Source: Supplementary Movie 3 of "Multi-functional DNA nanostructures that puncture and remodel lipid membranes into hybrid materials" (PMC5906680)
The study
The authors build small synthetic pores from six bundled DNA duplexes, about 9 nm high and 5 nm wide, carrying no, one or three cholesterol anchors. They use single-molecule fluorescence microscopy to study how these pores interact with lipid bilayers. No cells are involved: the membrane is a DOPC bilayer on a polyethylene glycol polymer cushion over glass.

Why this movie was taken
It follows the variant with a single cholesterol anchor (NP-1C), used as a control for the three-anchor pore. NP-1C was added at 5 pM. Each pore carries one Alexa Fluor 647 dye, shown as white signal on black; the membrane itself is not labelled. Imaging is by total internal reflection fluorescence microscopy at 53 frames per second. The three panels were recorded directly after addition (0 min, left), 60 min later (centre) and 120 min later (right). The clock at lower left runs from 0 to 9 s within each recording. Scale bar 2 µm.

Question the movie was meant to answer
How do the labelled nanopores behave at the membrane over seconds, and does this differ between the three times after addition?

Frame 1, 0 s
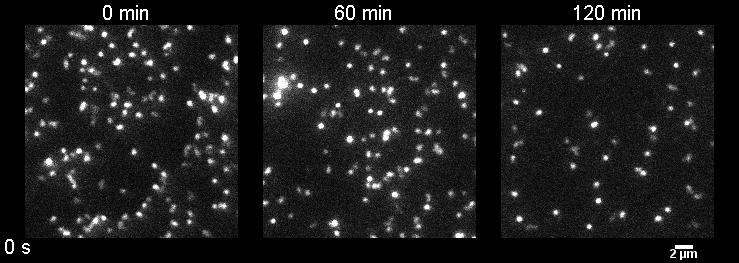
The system is a minimal, cell-free membrane: a fluid DOPC bilayer resting on a polymer cushion, which keeps it off the glass, and NP-1C, a bundle of six DNA duplexes. DNA is hydrophilic and highly charged, so the bundle has little affinity for the lipid core. Its one cholesterol can slip among the lipid tails and hold it at the bilayer, but a single anchor probably cannot pay the energetic cost of pushing a charged barrel through, so surface tethering is the expected state. TIRF excites only a thin layer above the glass, so pores at the membrane stand out over those in solution. The experiment asks whether tethered pores glide with the lipids or become held in place, and whether this changes over two hours.

At the start, NP-1C is already bound densely but unevenly in the 0 min field, with empty areas between crowded ones. Some pores give compact spots, others faint, smeared ones, as expected if they move during the roughly 19 ms exposure; only later frames can confirm that. The 60 min field is still well populated and includes one very bright patch, perhaps an aggregate or membrane defect. The 120 min field holds clearly fewer pores, through detachment, dye loss or simply local variation.

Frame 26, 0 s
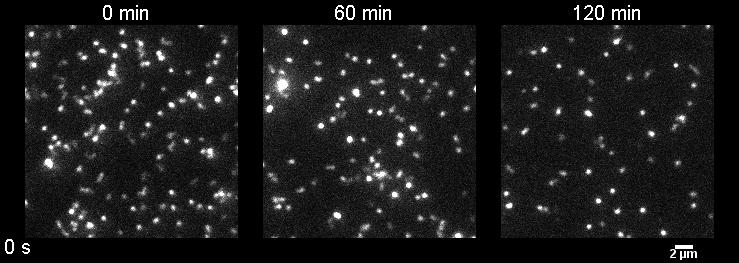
NP-1C is moving laterally in all three fields, as expected for a bundle tethered to a fluid bilayer. Within about half a second most pores have changed position, and many leave short smears, confirming that the faint spots noted earlier largely reflect motion during the exposure. Steps of about 0.4 µm per frame correspond to roughly 2 µm² per second for the mobile pores, with little difference among the three times. At 0 min the crowded and empty areas have largely rearranged, so the earlier unevenness was mostly transient rather than fixed membrane patches.

A minority of pores stay put. They are easiest to pick out at 60 min, where about a dozen spots remain in place beside mobile neighbours. About seven of the far fewer pores at 120 min also hold still, but only three at 0 min. These may be caught at bilayer defects, on the polymer cushion or on the glass; immobility alone does not show membrane insertion. The very bright 60 min object keeps its place while surrounding signal thins, suggesting a pinned aggregate. Pore numbers stay broadly similar within each field, so there is no clear net detachment or bleaching yet.

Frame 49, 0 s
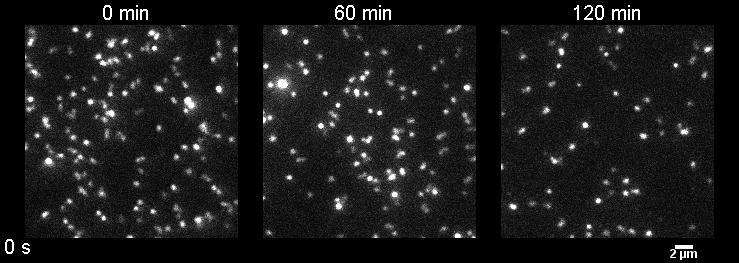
NP-1C keeps exploring the membrane by random lateral movement in all three fields, as a lipid-like anchor in a fluid bilayer should allow. Most pores have new positions with no shared direction, which argues against flow or stage drift. The crowd of pores in the lower part of the 60 min field loosens as its members wander apart, so it was probably a chance gathering.

Mobility is graded rather than simply on or off. In the 0 min field a bright spot creeps less than a micrometre while faint neighbours pass, and ends beside another spot. It may be a small cluster held by several cholesterols, or a pore dragging on the cushion; their closeness does not prove binding. Three spots, one of them bright, are pinned even at 0 min, so immobility does not require long incubation. Mobile pores still pass the pinned 60 min object, so the earlier thinning around it was probably local traffic. Pore numbers show no clear loss.

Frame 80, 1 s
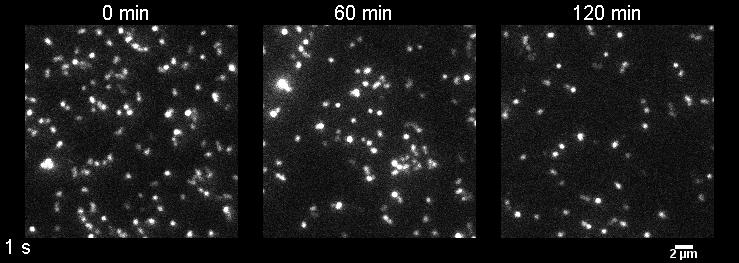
NP-1C remains membrane-bound and mobile in all three fields, and a close encounter at 0 min now resolves. The bright pair noted earlier comes apart: one bright member shifts only about a micrometre while other pores spread out nearby. Although identities are uncertain in such a crowd, this favours two independent particles passing within the optical blur over stable binding. The brighter, slower member may carry several pores, and so several anchors.

At 60 min, about a dozen spots hold position through the whole interval while mobile ones pass. Faint, mobile pores crowd the lower right again. At about 2 µm² per second a crowd several micrometres wide takes about a second to disperse, so a recurrence after half a second does not require a lasting bias in the bilayer or cushion. At 120 min, about seven pores stay fixed and a bright one wanders only about a micrometre, so slow and pinned states exist here too. Overall numbers show no clear loss, arguing against substantial detachment or bleaching within a second.

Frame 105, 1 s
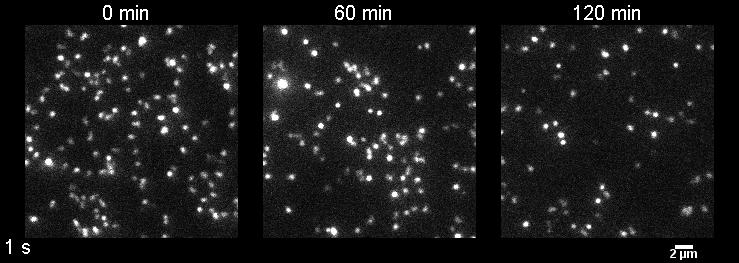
NP-1C stays tethered and keeps diffusing, and this interval separates its mobility states more clearly. At 0 min, the bright particle near the left edge holds position while dimmer pores come and go beside it. By the end it looks like a single compact spot, so it is pinned, and its earlier apparent extent was partly passing neighbours.

At 120 min, about seven pores stay fixed, whereas a bright one probably moves about 2 µm and ends beside another pore. That net distance is ordinary for a free pore over half a second, but its individual steps are small, about 1.3 µm² per second against roughly 2 for typical pores. Extra anchors could explain this: in other work, membrane-bound dynamin oligomers diffuse in inverse proportion to their subunit number (PMC8490153). It is not trapped.

At 60 min, the crowd persists but spreads. A group several micrometres wide should take about a second to disperse by diffusion alone, so its survival for half a second is no evidence of a local bias. Pore numbers show no clear loss.

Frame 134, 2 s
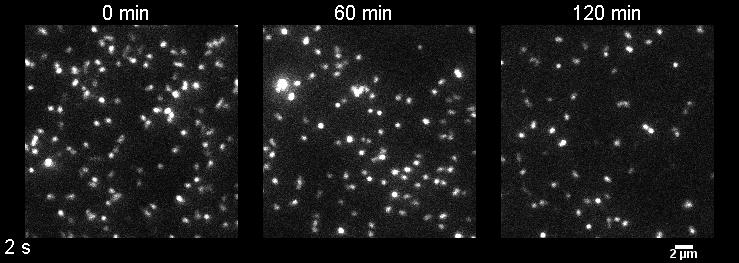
NP-1C still diffuses while anchored, and repeated encounters now suggest that pores meet at the membrane without lasting attachment. At 0 min, several bright pores right of centre draw into a short file, and two then blur together for roughly 0.2 s before beginning to separate. With one cholesterol each, chance overlap is enough to explain this, though brief contact cannot be excluded. At 120 min, the close pair noted earlier breaks up: one member stays close to its place, and the other moves off.

At 60 min, about a dozen pores keep their positions beside mobile neighbours, against three at 0 min. Seven remain fixed at 120 min, where there are only about half as many pores as at 0 min. The pinned share is therefore roughly 2%, 12% and 11%, which hints that trapping increases within the first hour and then levels off, but single fields cannot prove it. The bright aggregate stays pinned; its changing outline is probably partly a mobile pore passing over it. The lower crowd spreads but remains denser than the area above, as slow relaxation of a chance crowd allows. Overall numbers show no clear loss.

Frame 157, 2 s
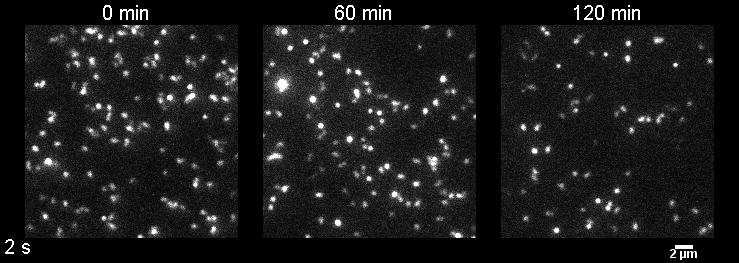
NP-1C continues to slide across the bilayer, and several encounters end in separation, supporting chance meetings over stable binding. At 0 min the two bright pores that had blurred together come apart over the next few tenths of a second, ending about 4 µm from each other. A bright knot near the middle of the 60 min field, gathered around a pinned spot, loosens into separate spots, and a close pair at 120 min also splits. The three 0 min fixed spots and the large 60 min aggregate stay pinned, as do seven pores at 120 min.

At 60 min, mobile pores surround a nearly empty area in the upper right without filling it, while one faint spot inside stays fixed. Free diffusion at the measured rate would leave a gap this empty only about once in twenty such half-second stretches. A local membrane difference is therefore possible but weakly supported, because chance gaps this wide also take more than a second to fill, and the unlabelled lipid cannot show the bilayer. Overall pore numbers show no clear loss.

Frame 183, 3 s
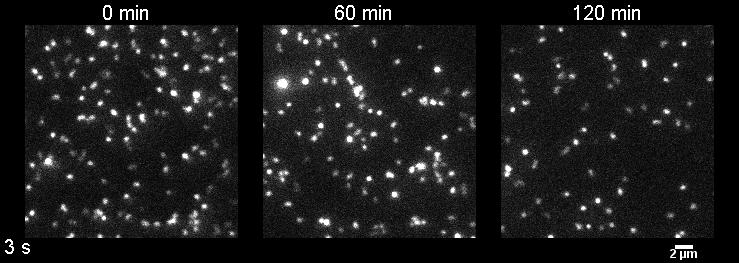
NP-1C remains tethered and diffusing, and this interval shows again that nearby pores seldom stay together. In the middle of the 0 min field, a row of pores forms and breaks up within about a tenth of a second, too briefly to suggest assembly into a chain. At 120 min, two bright pores meet, overlap for roughly 0.2 s, then separate, as independent single-anchor particles should. A mobile pore also comes close to the pinned 60 min aggregate and ends apart from it, so being near the aggregate need not mean capture.

One bright 0 min pore can be followed as it wanders about 4 µm, so a bright particle can travel far; across many pores, though, the brightest diffuse only about half as fast as the rest, as small clusters with several anchors would. Three 0 min spots and seven 120 min pores remain fixed.

At 60 min, pores line the border of the sparse upper-right area, which stays largely empty. That fits a local membrane difference, but random arrangement could produce the line, and a chance gap several micrometres wide is slow to refill. Pore numbers show no clear loss.

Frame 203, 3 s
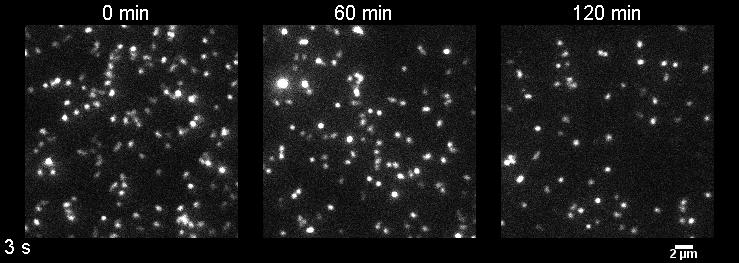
NP-1C remains tethered and diffusing, and the sparse areas now look less like membrane defects. At 60 min, a bright pore moves about 2 µm through the sparse upper-right region in roughly 0.4 s. The bilayer is therefore present and fluid along that path, which weakens my earlier suggestion of a local membrane difference. At 0 min, a gap about 5 µm across also stays nearly empty, with pores finally strung along its edge. Such gaps thus occur without long incubation and may simply refill slowly by diffusion.

Mobility is still mixed. At 0 min, two bright particles beside this gap each wander only about a micrometre, draw close, yet remain separate, while dimmer pores rearrange around them. They may carry more anchors or drag on the cushion. About a dozen pores stay pinned at 60 min, against three at 0 min and seven at 120 min. Relative to the pores present, pinning is several times commoner at both later times than in the fresh sample, though it does not rise further after 60 min. Pore numbers show no clear loss.

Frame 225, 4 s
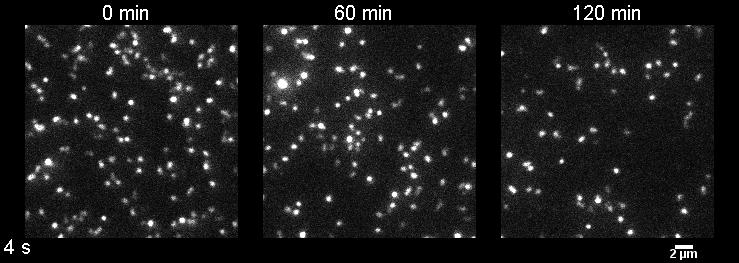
NP-1C diffuses fast enough to redistribute across the membrane in a fraction of a second. At 0 min, the row of pores along the left side of the gap breaks up and dim pores move in, filling the gap within about 0.2 s. That patch of bilayer was therefore open to them and only momentarily empty, so gaps alone are poor evidence for membrane differences.

Slow particles stand out against this traffic. Two bright ones on the right of the 0 min field stay within about a micrometre for the whole interval and diffuse at roughly 0.8 µm² per second, less than half the usual rate, probably because they carry extra anchors or drag on the cushion. At 60 min, the bright slow pore travels roughly another 2 µm through the sparse area, while dimmer pores now occupy its lower part.

About a dozen 60 min pores stay pinned, one finally ringed by mobile pores without clear evidence of binding. Three 0 min spots and seven 120 min pores also hold. Pore numbers show no clear loss.

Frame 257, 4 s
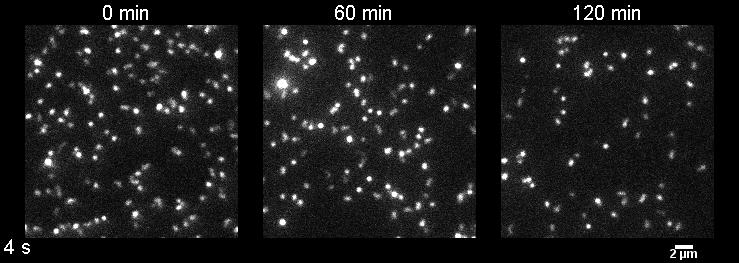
NP-1C continues to diffuse as mostly independent tethered particles. At 0 min, pores line up in a diagonal row several micrometres long within about 0.1 s, and by about 0.3 s the row has broken up. Assembly or a lasting track in the bilayer should survive longer, so this again looks like chance alignment.

The two bright, slow 0 min particles draw within about 2 µm of each other, then move apart while dim pores pass, so proximity does not capture them. Each drifts a couple of micrometres or more at about half the usual rate, suggesting extra drag rather than fixation. At 60 min, the bright pore in the sparse area and another near the lower left edge also take small steps, about 0.8 µm² per second against roughly 2 for other pores. Both are about twice as bright as ordinary pores, so each may be a pair held by two cholesterols. Intermediate mobility is thus not confined to fresh samples.

About a dozen 60 min pores, seven at 120 min and three at 0 min remain pinned. Pore numbers show no clear loss.

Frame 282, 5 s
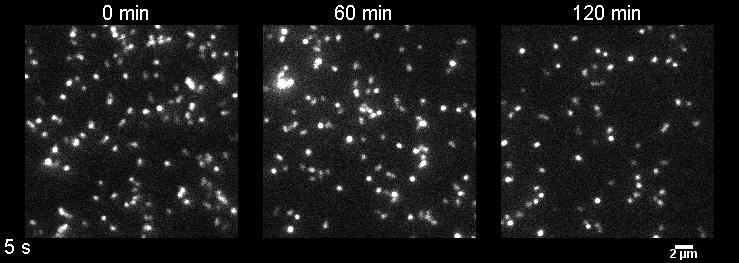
NP-1C remains tethered and diffusing, and its slower particles continue to explore only small areas while other pores redistribute around them. At 0 min, one bright particle right of centre stays within roughly a micrometre over nearly half a second, while two bright neighbours wander a couple of micrometres. One of these ends overlapping another pore, too briefly to call binding. Extra anchors or drag on the cushion could explain the slow movement; random stepping alone may account for the differences between them.

Dim pores fill the gap in the lower right of the 0 min field while a sparse band opens near its middle, again showing that gaps need not mark impermeable membrane. At 60 min, the slow bright pore in the sparse upper right now advances little, and pores gather into a loose vertical file, probably by chance.

About a dozen 60 min pores, seven at 120 min and three at 0 min stay pinned. Numbers show no clear loss.

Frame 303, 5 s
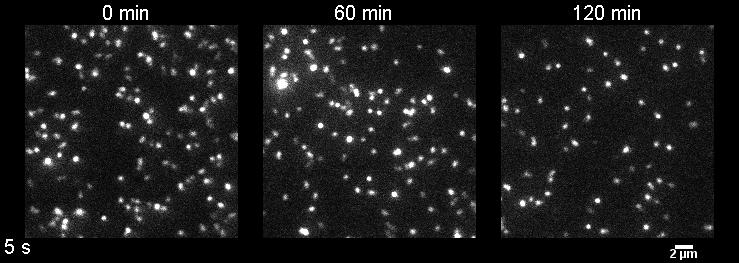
NP-1C keeps redistributing across the fluid bilayer. At 0 min, the sparse band near the middle fills with pores while a new gap, several micrometres wide, opens left of centre within roughly 0.3 s. Pores had occupied that patch just before, so their absence reflects chance movement rather than a missing membrane.

One bright 0 min particle barely moves for about 0.15 s, then travels only about 1.5 µm as dim pores change places around it. It diffuses at roughly 0.65 µm² per second throughout, and random stepping at that rate often produces so short a pause, so intermittent drag need not be invoked; extra anchors would suffice. At 120 min, a bright pore likewise stays within roughly a micrometre without being fully fixed, so slow particles occur in both samples.

At 60 min, mobile pores end scattered around the bright aggregate, with no clear capture. About a dozen pores there stay pinned, as do seven at 120 min and three at 0 min. Pore numbers show no clear loss.

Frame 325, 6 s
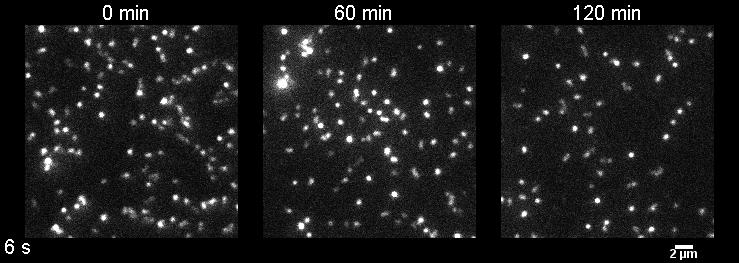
NP-1C keeps diffusing at all three times, but the pores do not reshuffle equally fast everywhere. At 0 min, the gap left of centre changes outline yet stays sparse for most of the interval, with only a few pores entering. This is slower refilling than I noted for other gaps, though free diffusion alone leaves gaps this size for such times. On its border, one bright pore stays within about 2 µm, slowing for roughly 0.1 s before moving on, which random stepping explains without any trap.

At 120 min, several pores form a diagonal row on the right that appears to hold for roughly 0.2 s, longer than the rows seen at 0 min. Its outer member is a pinned pore, and the others are mobile neighbours, so a chance meeting beside a fixed spot is the simplest reading.

At 60 min, bright pores bunch around a pinned spot about 5 µm from the aggregate, without clear capture. About a dozen spots there remain pinned, as do seven at 120 min and three at 0 min. Pore numbers show no clear loss.

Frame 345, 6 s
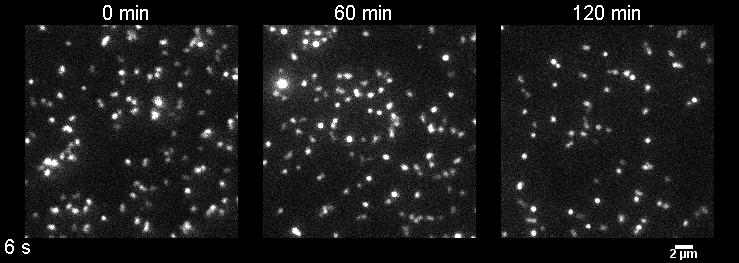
NP-1C keeps diffusing as individual tethered pores, and the 120 min row I flagged now comes apart. Its pinned outer member stays while the others spread to unequal spacings over a few tenths of a second and leave the diagonal, as expected of neighbours meeting by chance. At 60 min, the bright bunch at some distance from the aggregate loosens into separate spots and leaves its pinned pore behind, so the mobile ones were crowded rather than captured. The ring of pores in the upper middle at the end forms only late and includes several pinned pores along its lower edge, so it need not reflect any structure in the bilayer.

At 0 min, a bright patch right of centre stays within about a micrometre while changing outline, then resolves into two spots about 1.5 µm apart. Several slow pores overlapping, or a small cluster met by passing pores, would explain this. The gap left of centre remains largely sparse, without proving a membrane difference.

About a dozen 60 min pores, seven at 120 min and three at 0 min stay pinned. Pore numbers show no clear loss.

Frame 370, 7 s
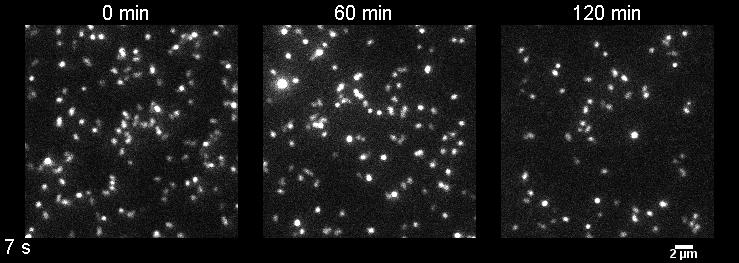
NP-1C keeps diffusing, and pores now enter the 0 min gap left of centre from about 0.1 s onward and cross it. The bilayer there is open to them, which further weakens the idea of a membrane difference, although the area remains thinly populated.

A compact spot in the lower part of the 0 min field holds its place throughout, as do the left-edge particle and a fainter spot in the upper left, so the fresh sample has its own small pinned population. The bright patch right of centre loses its second spot, but one bright particle remains within about a micrometre, probably through extra anchors or drag on the cushion. A short row near it forms, dissolves and briefly re-forms, most simply by chance in a crowd.

At 60 min, the ring breaks up as its mobile members leave the pinned ones, confirming it was transient, while the bright sparse-area pore lingers, then moves about 2 µm. A 120 min pore also creeps. About a dozen 60 min pores and seven at 120 min stay pinned. Pore numbers show no clear loss.

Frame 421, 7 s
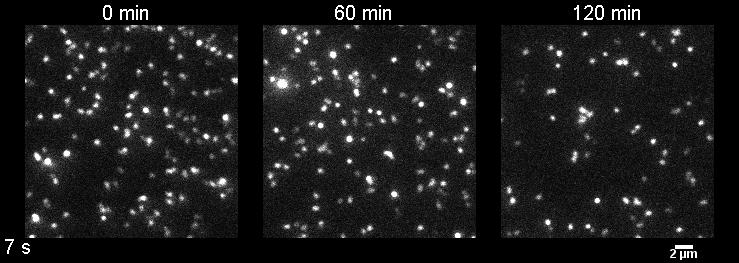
NP-1C remains tethered and diffusing, and its pores still gather and scatter without forming lasting assemblies. At 0 min, the crowd right of centre loosens into scattered pores over about half a second, while one bright particle at its core stays within roughly 1.3 µm for almost a second. It diffuses at about 0.6 µm² per second, under a third of the usual rate, probably through extra anchors or drag on the cushion. A bright knot in the upper right of that field forms and vanishes within about 0.3 s, as brief overlap would.

At 120 min, four or five pores draw together over a few tenths of a second into a tight group; whether they bind cannot be judged yet. At 60 min, the bright sparse-area pore lingers, then probably shifts 2–3 µm and lingers again. Random stepping of a slow particle can look like this, so it is weak evidence for intermittent drag, and a swap of identity is possible.

About a dozen 60 min pores, seven at 120 min and three at 0 min, including the lower spot, stay pinned. Pore numbers show no clear loss.

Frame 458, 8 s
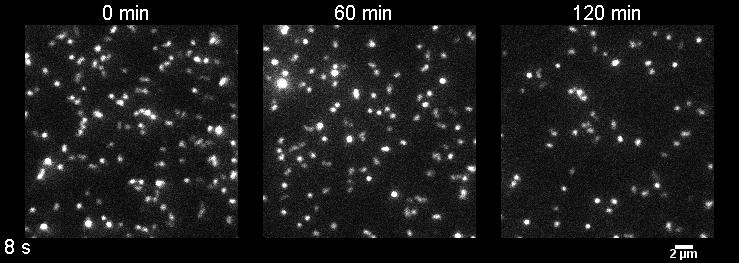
NP-1C pores meet but do not stick here: the tight 120 min group whose binding I left open breaks apart within about 0.1 s, its pores ending a few micrometres from one another. That is what independent bundles, each on one cholesterol, should do when they meet by chance. A similar small group appears near the top of that field at the end, but it cannot yet be read as assembly.

At 0 min, the bright particle right of centre now stays within about 0.65 µm for over half a second while dim pores surround it, leave and finally form a short row through it. It still takes small steps, about 0.5 µm² per second, and at that rate so short a range is expected; it is a slow diffuser rather than a pinned pore. A bright particle near the lower left corner, moving at about 1 µm² per second, covers only about 1.5 µm. Extra anchors or contact with the cushion could slow both.

About a dozen 60 min pores, seven at 120 min and three at 0 min stay pinned, as does the 60 min aggregate. Pore numbers show no clear loss.

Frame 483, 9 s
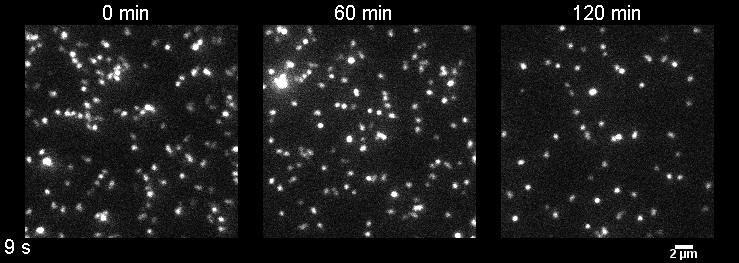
NP-1C ends the recording as it began, tethered by one cholesterol and mostly diffusing. The small 120 min group left open last time loosens within about 0.1 s and scatters soon after, so it was a chance meeting. At 0 min, a diagonal file about 10 µm long forms and breaks up within roughly 0.1 s, and a shorter horizontal row replaces it.

The bright 0 min particle right of centre wanders just over 1 µm at about 0.7 µm² per second, as a slow diffuser should. The left-edge particle holds still as pores come and go; with one dye per pore, its signal, more than twice that of an ordinary spot, suggests a cluster. A 120 min pore near the lower left creeps about 1.3 µm.

About a dozen 60 min spots, seven at 120 min, three at 0 min and the 60 min aggregate stay pinned. Mixed mobility persists, as expected for surface tethering, though insertion is not tested directly. The pinned share is about five times higher at 60 and 120 min than in the fresh sample, without a further rise between the two. The sparser 120 min field remains unexplained.

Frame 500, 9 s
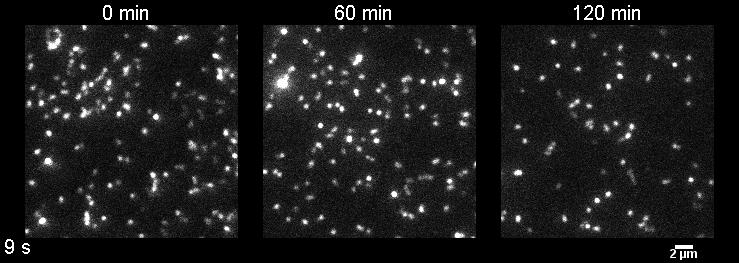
NP-1C is still sliding laterally in this last stretch, and the horizontal row of pores at 0 min comes apart. Its members keep a loose line for roughly 0.15 s, shifting within it, then scatter into a broad crowd, as separate tethered bundles should. A ring about 1.5 µm across appears near the top left of that field only at the very end. Several mobile pores had gathered there just before, so chance crowding is the simplest reading, though a small cluster cannot be excluded.

The left-edge particle holds still while neighbours touch and leave it, finishing as a compact spot. Its earlier breadth was partly passing pores, but even when alone it gives at least twice the signal of an ordinary single spot, so a pinned cluster remains likely. The bright particle right of centre creeps about 1.3 µm.

About a dozen 60 min spots, the aggregate, seven spots at 120 min and three at 0 min stay pinned. All three times thus share a mobile majority with a slow or trapped minority, and the trapped part is larger at the two later times. Pore numbers show no clear loss.

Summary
NP-1C is a hydrophilic DNA barrel that probably lies tethered on the fluid DOPC bilayer, its single cholesterol held among the lipids. From 0 to 9 s, most pores in all three fields move randomly at about 2 µm² per second, smearing within single exposures and covering 1–2 µm in half a second. This rate is much the same at 0, 60 and 120 min. Crowds, rows and gaps form and dissolve about as free diffusion predicts, and followed encounters mostly end in separation, such as the pairs at 2–3 s and the tight 120 min group at 8 s, so pores meet without lasting assembly. The brightest mobile particles diffuse only about half as fast as the rest. Some particles stay fixed throughout: three at 0 min, about a dozen spots plus the large aggregate at 60 min, and seven at 120 min. The 120 min field holds roughly half as many pores as the 0 min field, but none shows net loss within 9 s and no fixed spot vanishes, so detachment and bleaching are slow on this timescale.

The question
Over seconds, the pores mainly diffuse laterally, with a slow or pinned minority, at all three times. The mobile pores do not slow measurably over two hours. What changes is the pinned share: about 2% of pores at 0 min, 12% at 60 min and 11% at 120 min, so trapping grows in the first hour and then levels off in these fields. The movie answers the question partly, because one field per time cannot separate a time trend from variation between fields. The companion movies give scale: the three-anchor pore goes from about 11% fixed at 0 min to nearly all fixed at 60 min, and the pore without cholesterol shows almost no bound spots. One anchor therefore suffices for binding but leaves most pores mobile. Mobility fits surface tethering, yet does not itself test whether pores cross the bilayer.

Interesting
1. *Fixed sites.* About a dozen compact spots at 60 min and seven at 120 min keep their places for 9 s while mobile pores pass. Bilayer defects, cushion contact or glass adsorption could hold them. Many at 60 min are brighter than a mobile pore, as small clusters would be, whereas those at 120 min are mostly of single-pore brightness. I am confident of the pinning, not its cause. Label the lipid, bleach and watch for recovery around each spot, and vary the cushion.

2. *Intermediate mobility.* Some bright pores diffuse steadily at roughly 0.6–1 µm² per second, including one right of centre at 0 min and one in the sparse 60 min area. Small clusters with several cholesterols are the likeliest cause, since dynamin oligomers on supported bilayers slow in inverse proportion to subunit number (PMC8490153); overlapping spots and cushion drag are alternatives. Their apparent pauses need no explanation beyond random stepping. Confidence is moderate. Counting bleaching steps on slow and fast particles would test it.

3. *Fewer pores at 120 min.* Pores may leave the membrane or aggregate over hours, dyes may bleach, or the field may simply differ. The lower density is clear; a time trend is uncertain. Count many fields, compare unexposed areas, and exchange the buffer to test whether pores detach.

